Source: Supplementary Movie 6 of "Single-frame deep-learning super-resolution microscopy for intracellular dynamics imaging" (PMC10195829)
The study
The authors develop SFSRM, neural networks that compute a super-resolution image from one diffraction-limited fluorescence frame, and try it on several structures in living cells.

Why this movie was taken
It applies the method to the uptake and later handling of EGF receptor. Live Beas2B cells express EGFR-EGFP (green) and Halo-clathrin labelled with the dye Halo-SiR (magenta). They received EGF (5 ng/ml, 3 min) to induce endocytosis, then fresh medium, before imaging on a Zeiss Elyra 7 in HILO mode. The movie is edited, with title cards and labelled segments. Where two panels are stacked, the upper appears to be the raw blurred image and the lower the SFSRM reconstruction of the same area (inferred from appearance); fine detail in reconstructions is network-computed. Two-colour imaging was apparently at 0.5 Hz for 200 time points; a clathrin-only part was at 1 Hz for 250. A clock in seconds and a 1 µm scale bar are printed in the zoomed segment.

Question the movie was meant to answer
How do clathrin and EGFR signals change in shape, position and relation to each other over time after EGF treatment?

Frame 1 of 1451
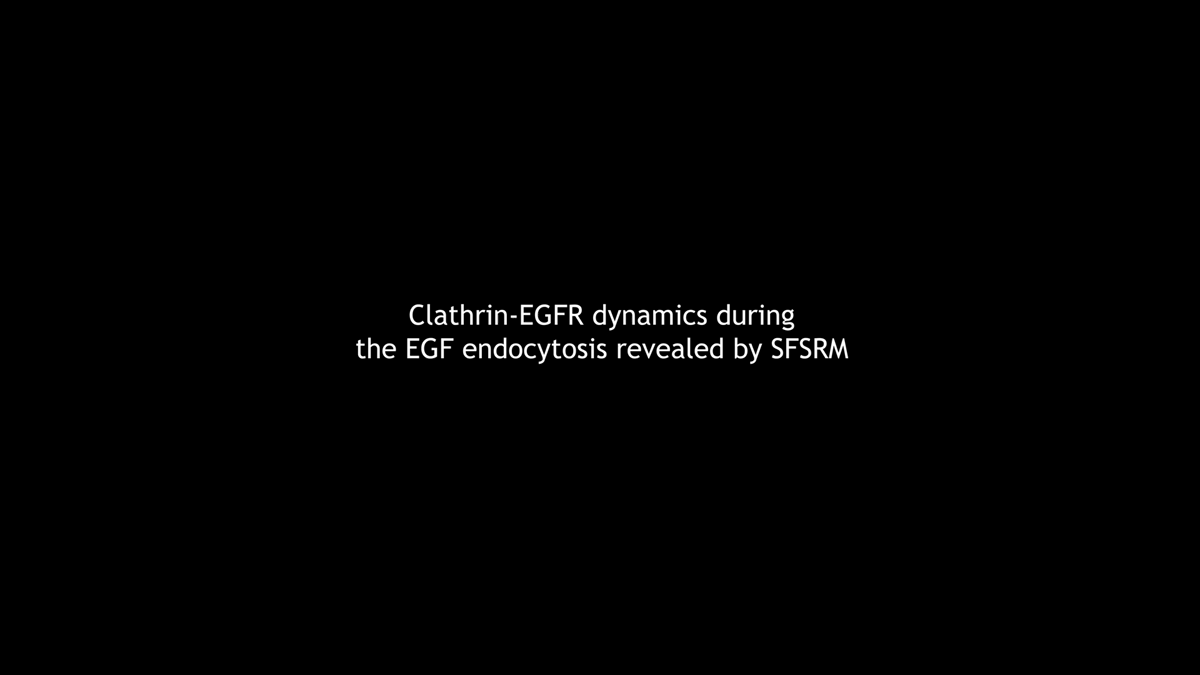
Beas2B cells, a human bronchial epithelial line, carry EGF receptor in the plasma membrane and take it in once it binds ligand. In other work, EGF binding makes receptors dimerise and phosphorylate one another; adaptors such as AP2 and Grb2, along with ubiquitination, then link them to clathrin. Clathrin triskelia assemble into a curved lattice, dynamin cuts the neck, and the coat is stripped by auxilin and Hsc70 within seconds, so the vesicle can fuse with early endosomes. From there receptors recycle or go on to lysosomes, and clathrin also forms flat patches on endosomes and coats at the trans-Golgi network. At low EGF doses such as the 5 ng/ml used here, the clathrin route usually dominates and recycling is favoured.

EGFR-EGFP will report receptor at the surface and in endosomes alike, while Halo-clathrin will report coats wherever they form, so overlap alone will not prove uptake. The test is whether the two gather, move and part together over time.

This opening frame is only a title card naming clathrin–EGFR dynamics, so it shows no cell state. Because the EGF pulse and medium change preceded imaging, the first cells shown will probably already hold some internalised receptor, with uptake and sorting overlapping.

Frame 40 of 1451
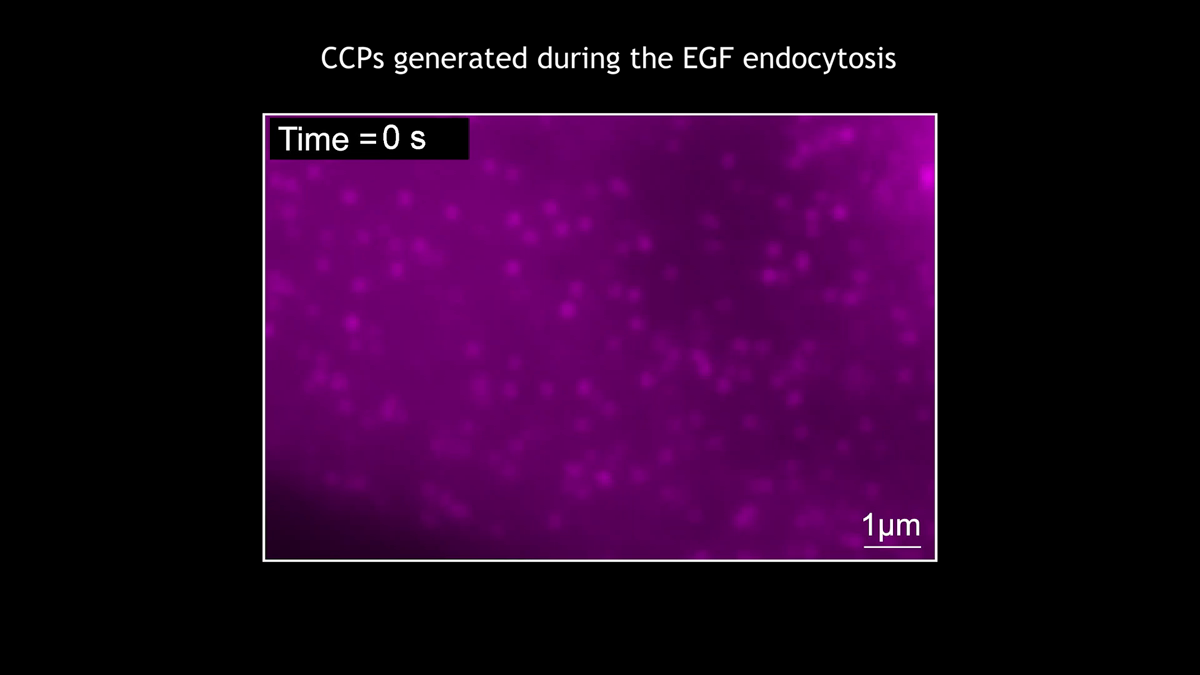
The cell already has many clathrin assemblies at or near its lower surface when the clock reads 0 s. Halo-clathrin marks roughly one discrete spot per square micrometre, which the authors' caption identifies as clathrin-coated pits (CCPs). They differ in brightness, probably because small, newly nucleated lattices sit beside fuller coats, though depth would also change brightness. In other cells, pits form continuously for housekeeping cargo such as transferrin receptor, so these need not all be responses to EGF, and EGFR is not shown here to tell.

Between the spots lies a diffuse signal, probably unassembled cytosolic triskelia, the pool from which coats grow, plus out-of-focus clathrin. It fades at one corner, likely where the cell thins or ends, and a brighter patch at the opposite side may be deeper Golgi or endosomal clathrin. Blur makes each spot about 0.3 µm wide, so coat size and curvature cannot be read. Assembly and loss await later times.

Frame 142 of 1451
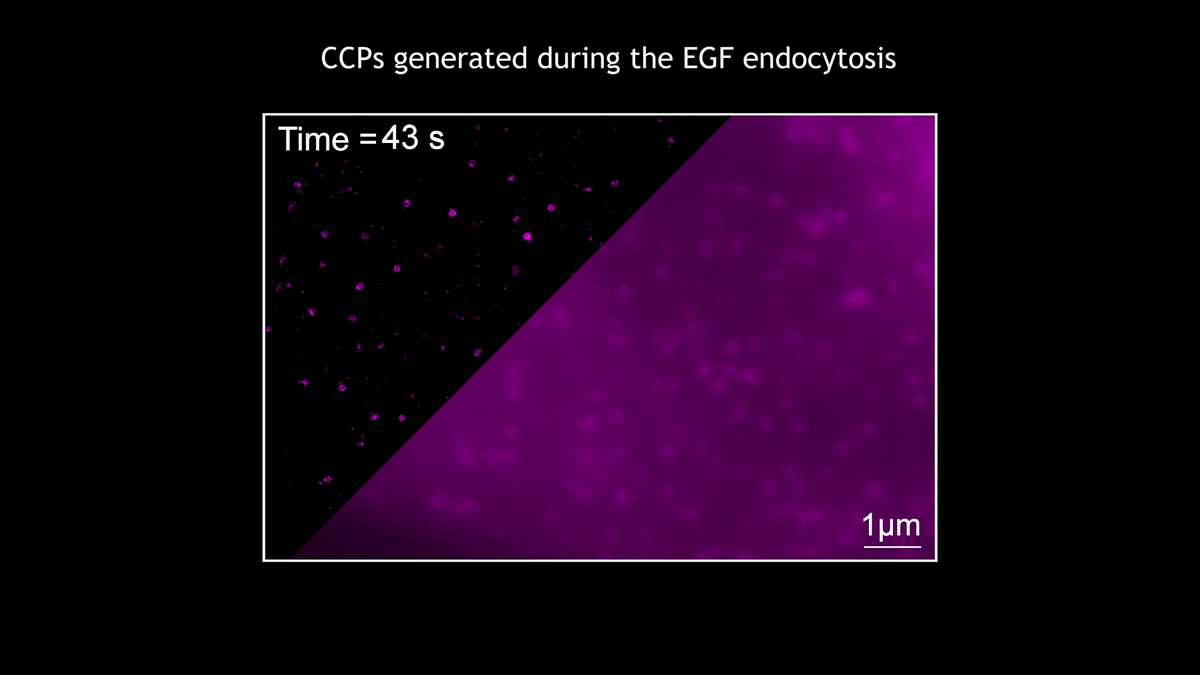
The coats turn over unevenly: most of the pits that can be followed keep their places, while a few neighbours grow or vanish. Near one side, a coat that stayed bright through 14 s had nearly gone by 22 s, a loss quick enough for scission and uncoating. Movement out of focus or collapse of an aborted pit would look the same. Elsewhere a weak assembly brightened by about 22 s and stayed bright, probably as triskelia joined its lattice or nearby coats gathered. The steady positions suggest that adaptors, membrane and cortical actin hold pits in place as they mature.

The reconstruction now sweeping across separates coats roughly 0.1–0.2 µm wide, and a few have dim centres. That fits domed lattices seen from below, though the network supplies this detail and also removes the diffuse pool. Without EGFR shown, their cargo remains unknown.

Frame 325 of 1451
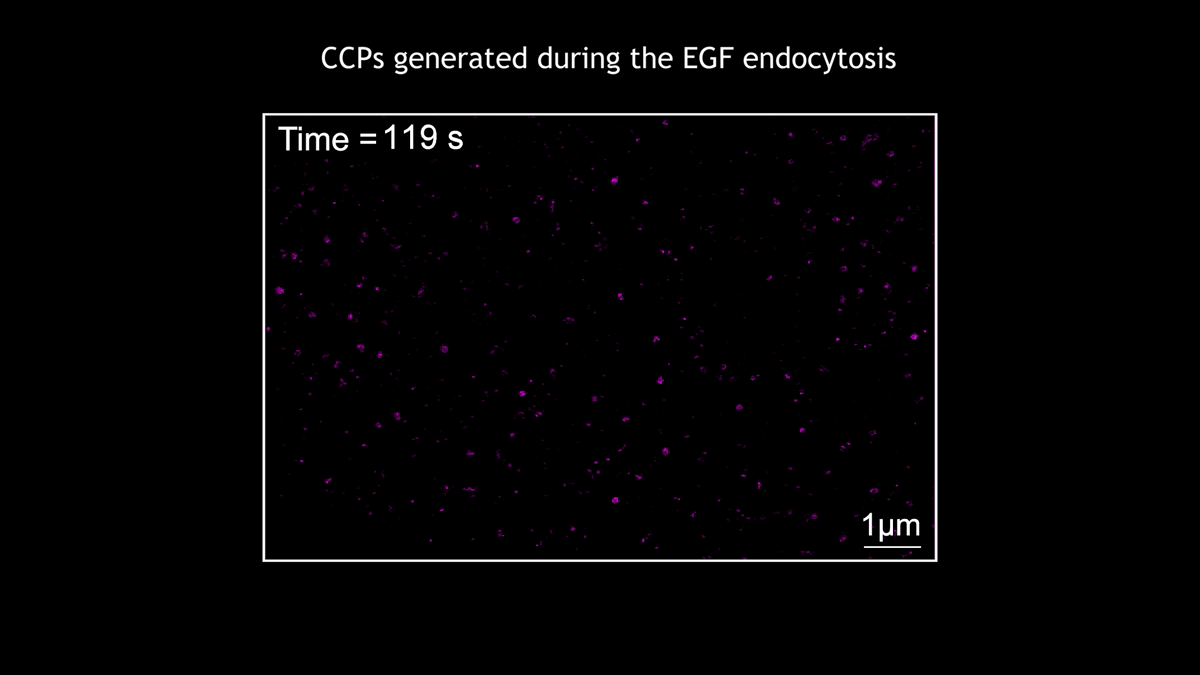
The cell keeps its clathrin sites in place while individual coats leave at different times. Several pits that can be followed stay within about 0.1 µm of their starting point from 68 to 119 s, and one keeps a dim centre in places, as a domed lattice would. In other cells, productive pits often last about 30–120 s, so these lifetimes fit maturing pits, though repeated assembly at one hotspot could look alike.

Of about 130 coats bright at 76–88 s, more than half still hold most of their signal by 108–119 s and about a fifth are largely gone. Two neighbours about 0.7 µm apart show how independent they are: one stays bright through 104 s, is gone by 109 s and does not return by 119 s, while the other fades at 89–95 s but is back by about 101 s. The first was probably stripped after scission, but abortion or movement out of focus remains possible. The second dimmed without leaving, a change that single-frame reconstruction could partly create.

Coats remain spread across the membrane, with no sign of a synchronised wave of loss or assembly.

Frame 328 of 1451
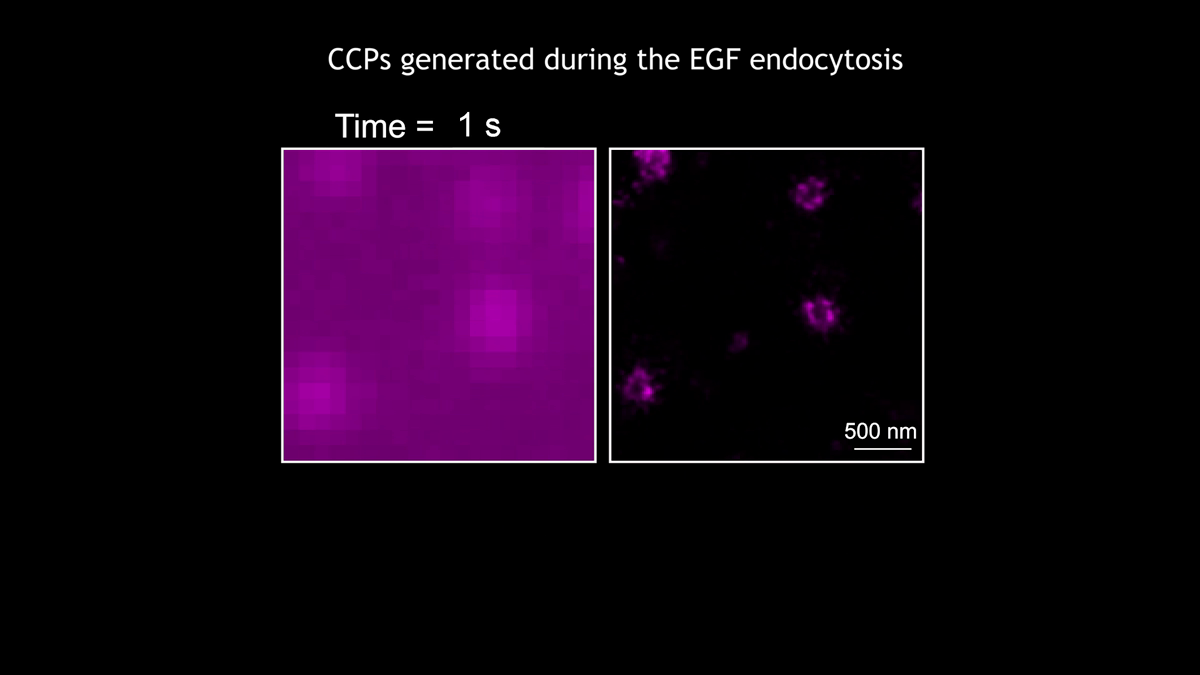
The cell is holding several well-formed clathrin coats in this small patch of membrane. The clock has gone back to 1 s because this is an enlargement of the field already seen, replayed from its start, so these are some of the same pits rather than a new set. Three have dim centres and brighter rims, as expected when a domed lattice is seen from below, because its sloping sides put more clathrin in the line of sight than its top. Their rims are beaded and uneven, but single triskelia or lattice gaps cannot be read from network-computed detail.

A smaller, fainter assembly between them may be a newly nucleating lattice or a shrinking one. It has almost no counterpart in the blurred image, so it could also be a reconstruction error.

By the bar printed here the ringed coats are about 0.3 µm across, but by the bar on the wide view the same coats measure only about 0.12 µm, a roughly 2.5-fold disagreement. Coated pits in other work are 100–200 nm across (PMC9532848), and the wide bar gives blurred spots a width close to the diffraction limit, so I favour the smaller size. Growth and loss need later times.

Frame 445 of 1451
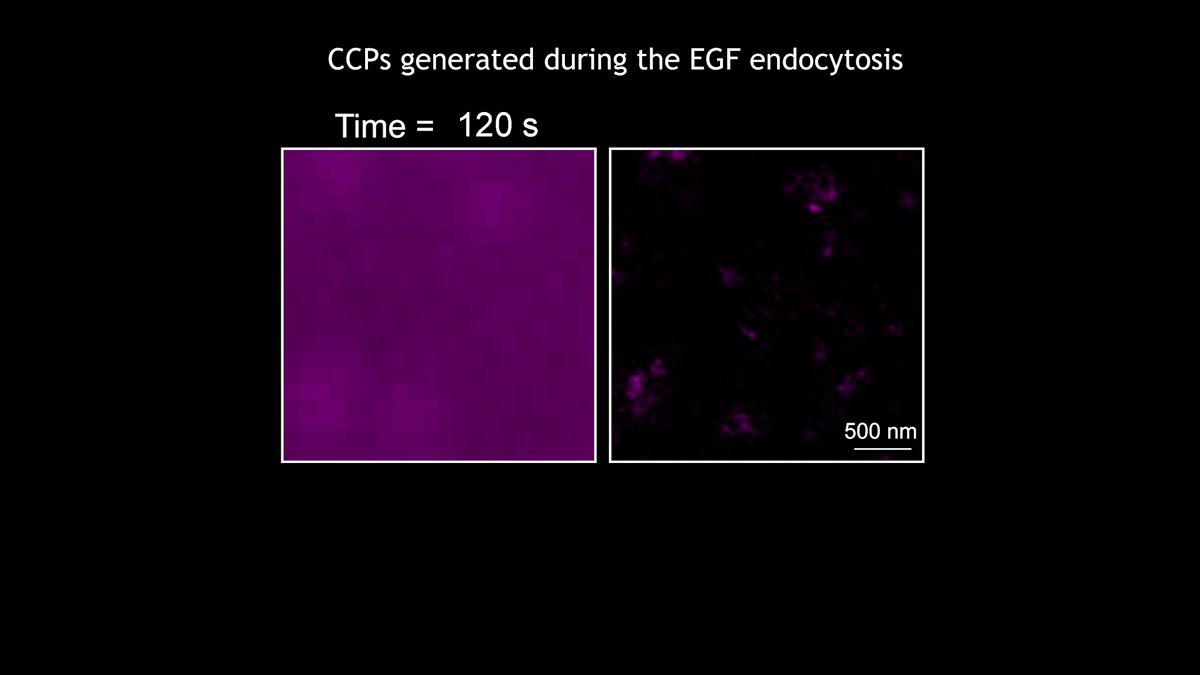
The cell loses one mature clathrin coat while building another nearby, about 0.4 µm away by the wide view's bar, so this patch of membrane turns over pit by pit. The brightest ringed coat holds its place and most of its signal until about 95 s. It then fades within some 12 s, shifting slightly as it dims, and by about 108 s it is gone from the blurred image too; this is the same loss seen in the wide view at 105–109 s. Its neighbours do not share the shift, so this is probably a pit pinching off and moving inward as its coat is stripped, though collapse of the lattice or movement out of focus could look similar.

The new coat is barely detectable at 20 s, clear by 42 s and brightest at about 60 s, at times ringed, as expected if triskelia build a lattice that then domes; by 120 s it has lost about half of that signal. The faint assembly seen at 1 s never matured, which favours a failed nucleation or a reconstruction error.

Two older coats persist but become ragged. The diffuse Halo-clathrin signal falls by about a quarter, so bleaching explains part of their dimming. Their own signal falls by half or more, so they have probably also lost clathrin or moved out of focus.

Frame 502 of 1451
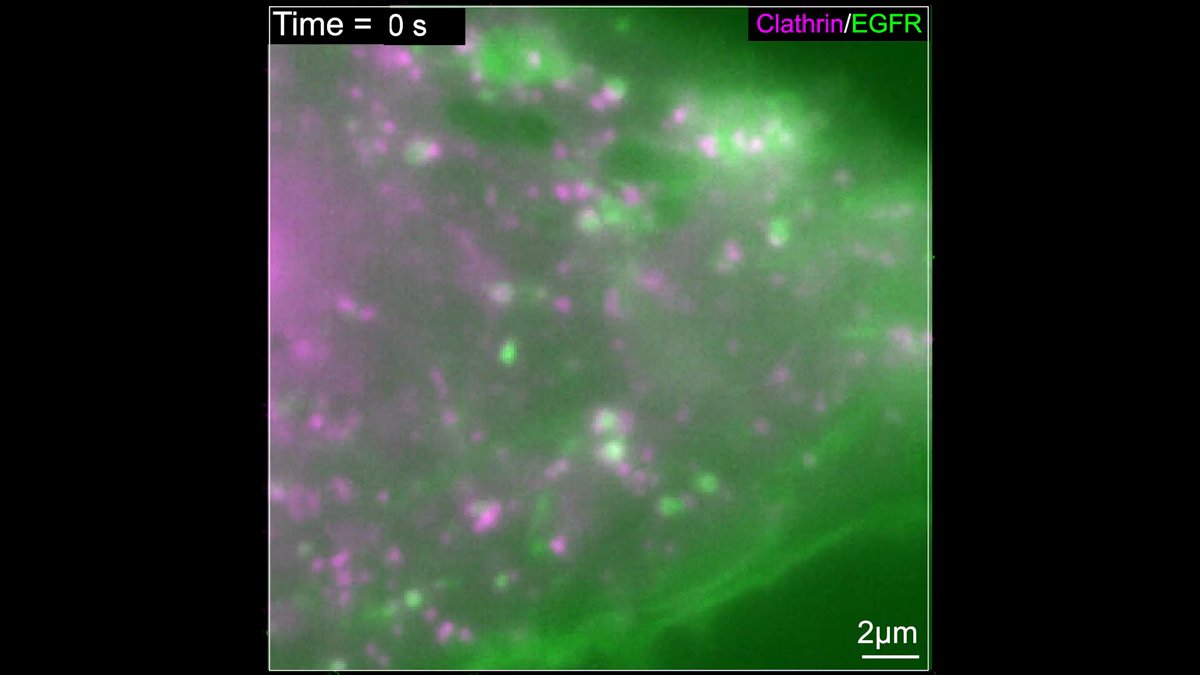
The cell now shows receptor and clathrin together, with EGFR apparently spread across several stages of trafficking. The clock restarts at 0 s, so this is a starting state rather than a continuation. EGFR-EGFP still lies diffusely toward the cell margin and along edge folds, so much receptor probably remains at the surface. It also fills discrete bodies, some with little clathrin signal, which fit vesicles or endosomes that have shed their coats.

Many clathrin spots have no obvious EGFR enrichment, supporting the earlier caution that pits also serve other cargo. Some larger EGFR bodies, up to about 1 µm across, overlap clathrin or carry it at one side. The offset differs in direction between bodies, so simple channel misalignment would not explain it. Clathrin patches on endosomes could, as could nearby pits. The broad clathrin haze deeper in the cell is probably Golgi and endosomal clathrin out of focus. One blurred image cannot separate these; joint movement will.

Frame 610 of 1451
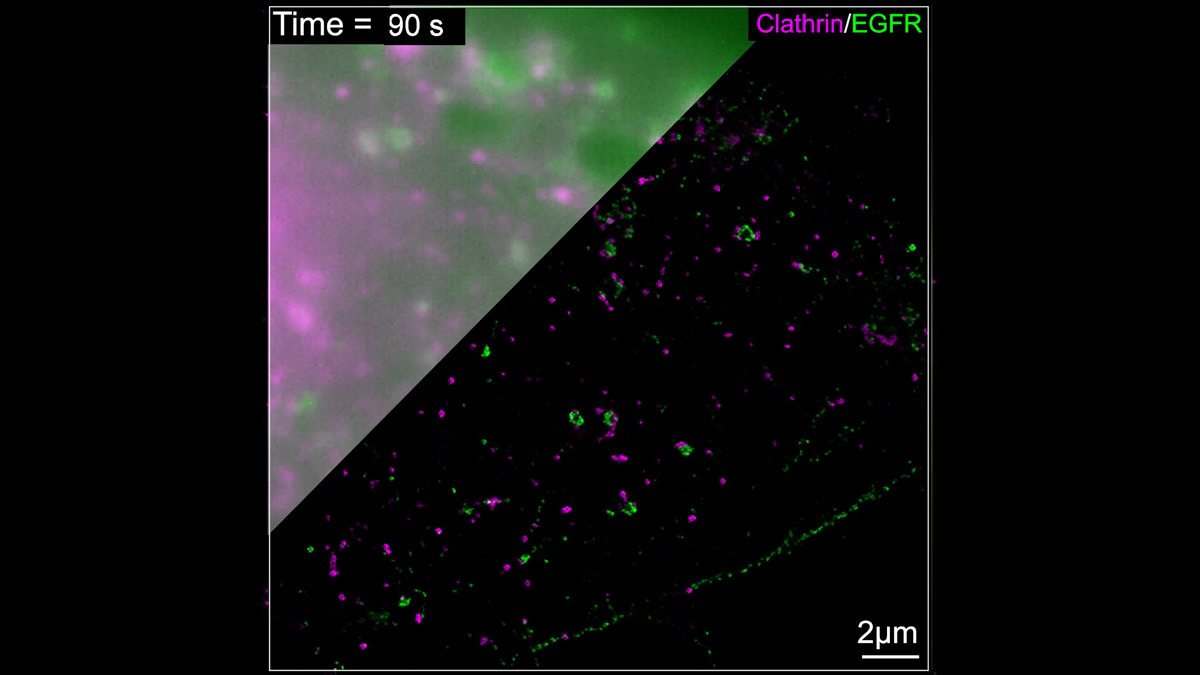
The cell is moving receptor-filled endosomes, some of which keep clathrin as they travel. Several EGFR bodies now resolve as rings about 0.5–0.7 µm across, too large for single coated vesicles, so I now favour endosomes with receptor in their outer membrane. The gaps and beads in the rings are network-computed.

An isolated EGFR body apparently shifts over a micrometre by 14 s, stays almost still from 44 to 74 s, then moves again. Such stop-and-go travel probably reflects motors on microtubules. Two neighbours about a micrometre apart remain unlike each other from 44 to 90 s: one keeps clathrin along its side, the other has little. That persistence favours an endosomal clathrin patch over chance overlap, though a nearby coat is still possible. In other cells, such patches gather ubiquitinated receptor for degradation.

Many small clathrin spots still lack obvious EGFR. The reconstruction suppresses diffuse receptor, so its disappearance does not show surface uptake.

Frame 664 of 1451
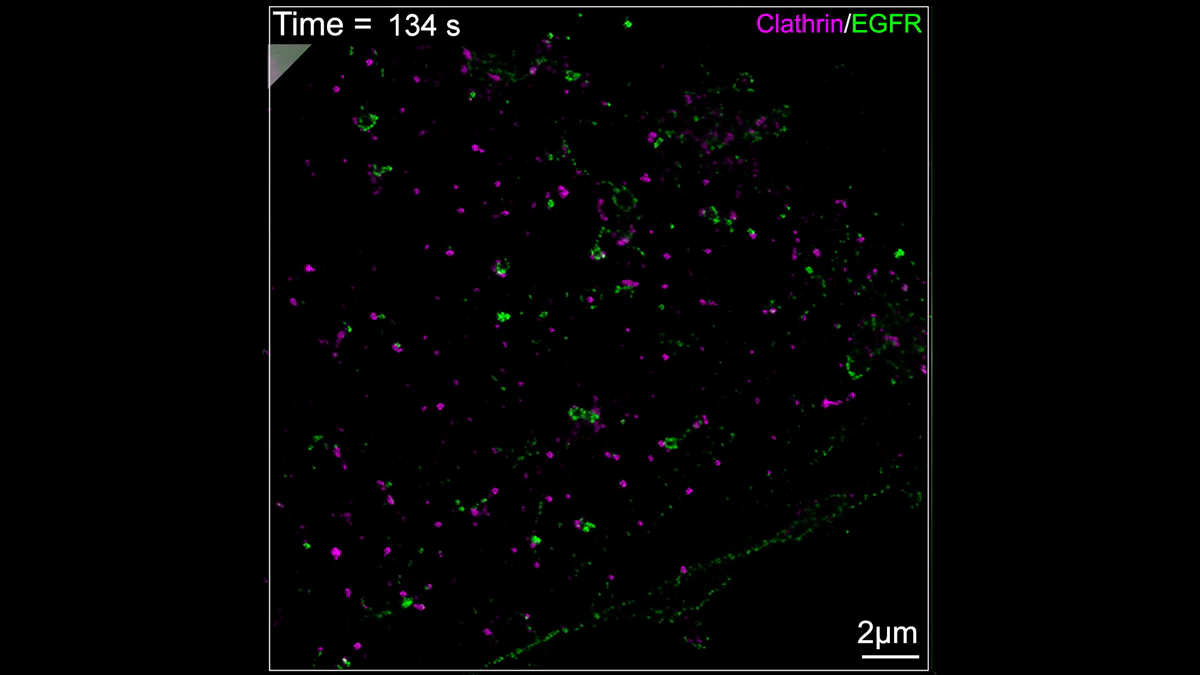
The cell brings two receptor-bearing endosomes into contact while stretching another. The two neighbours noted earlier close steadily from about 1.1 to 0.5 µm between 90 and 134 s. The clathrin-bearing one makes most of the move and brings its clathrin along its side, which strengthens the case for an endosomal patch over a nearby pit. Their EGFR rims touch but can still be told apart, so this shows apposition, perhaps docking. In other cells, Rab5 and EEA1 tether early endosomes before SNAREs fuse them; fusion is not seen here.

Nearer the margin, a further endosome elongates from about 114 s and is some 1.3 µm long by 134 s, with clathrin at one end and again part-way along. Opposing pull by motors would draw it out like this. Elsewhere, a beaded line of EGFR first appears at 134 s between an endosome and clathrin over a micrometre away, just as that endosome shifts away from it. Deeper in, one member of another pair shifts about a micrometre between 104 and 112 s while its partner barely moves, probably in a brief motor-driven run.

At the cell margin, EGFR goes from mostly one line to several, probably because surface membrane carrying receptor ruffles or folds. Many clathrin spots still lack EGFR.

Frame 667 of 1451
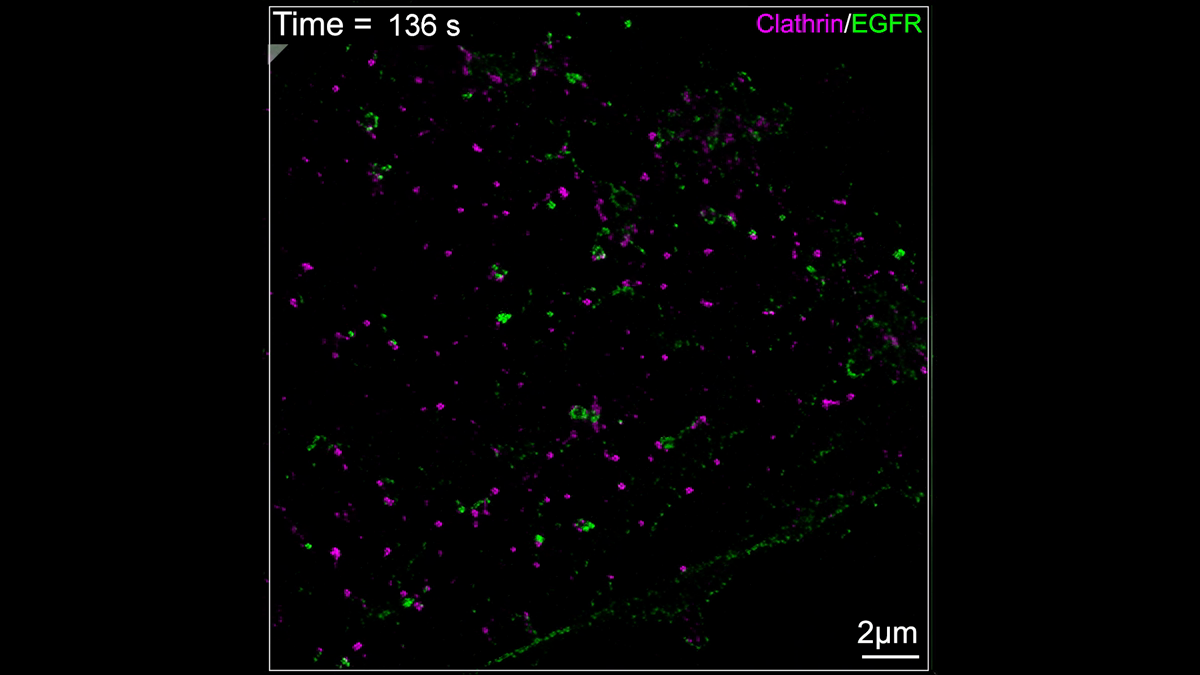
The cell probably pulls one receptor-bearing endosome apart in these 2 s. The body that was stretching near the margin, still continuous at 134 s, is seen at 136 s as two EGFR bodies with centres about 0.8 µm apart, joined at most by a few faint beads. The inner one opens into a ring with clathrin at its side; the compact outer one takes the clathrin that had lain part-way along. A thinned neck giving way would explain this, though one step cannot exclude a thin link that the reconstruction drops.

The two endosomes that came together are still touching, with centres about half a micrometre apart. Their EGFR outlines can still be told apart and clathrin remains on the same side, so this is still apposition rather than fusion.

Elsewhere, a large EGFR ring and a bright compact EGFR body hold their places, and most clathrin spots without obvious EGFR stay put, as anchored pits would. The beads around the rings rearrange between consecutive time points. That is more likely frame-by-frame reconstruction noise than receptor regrouping.

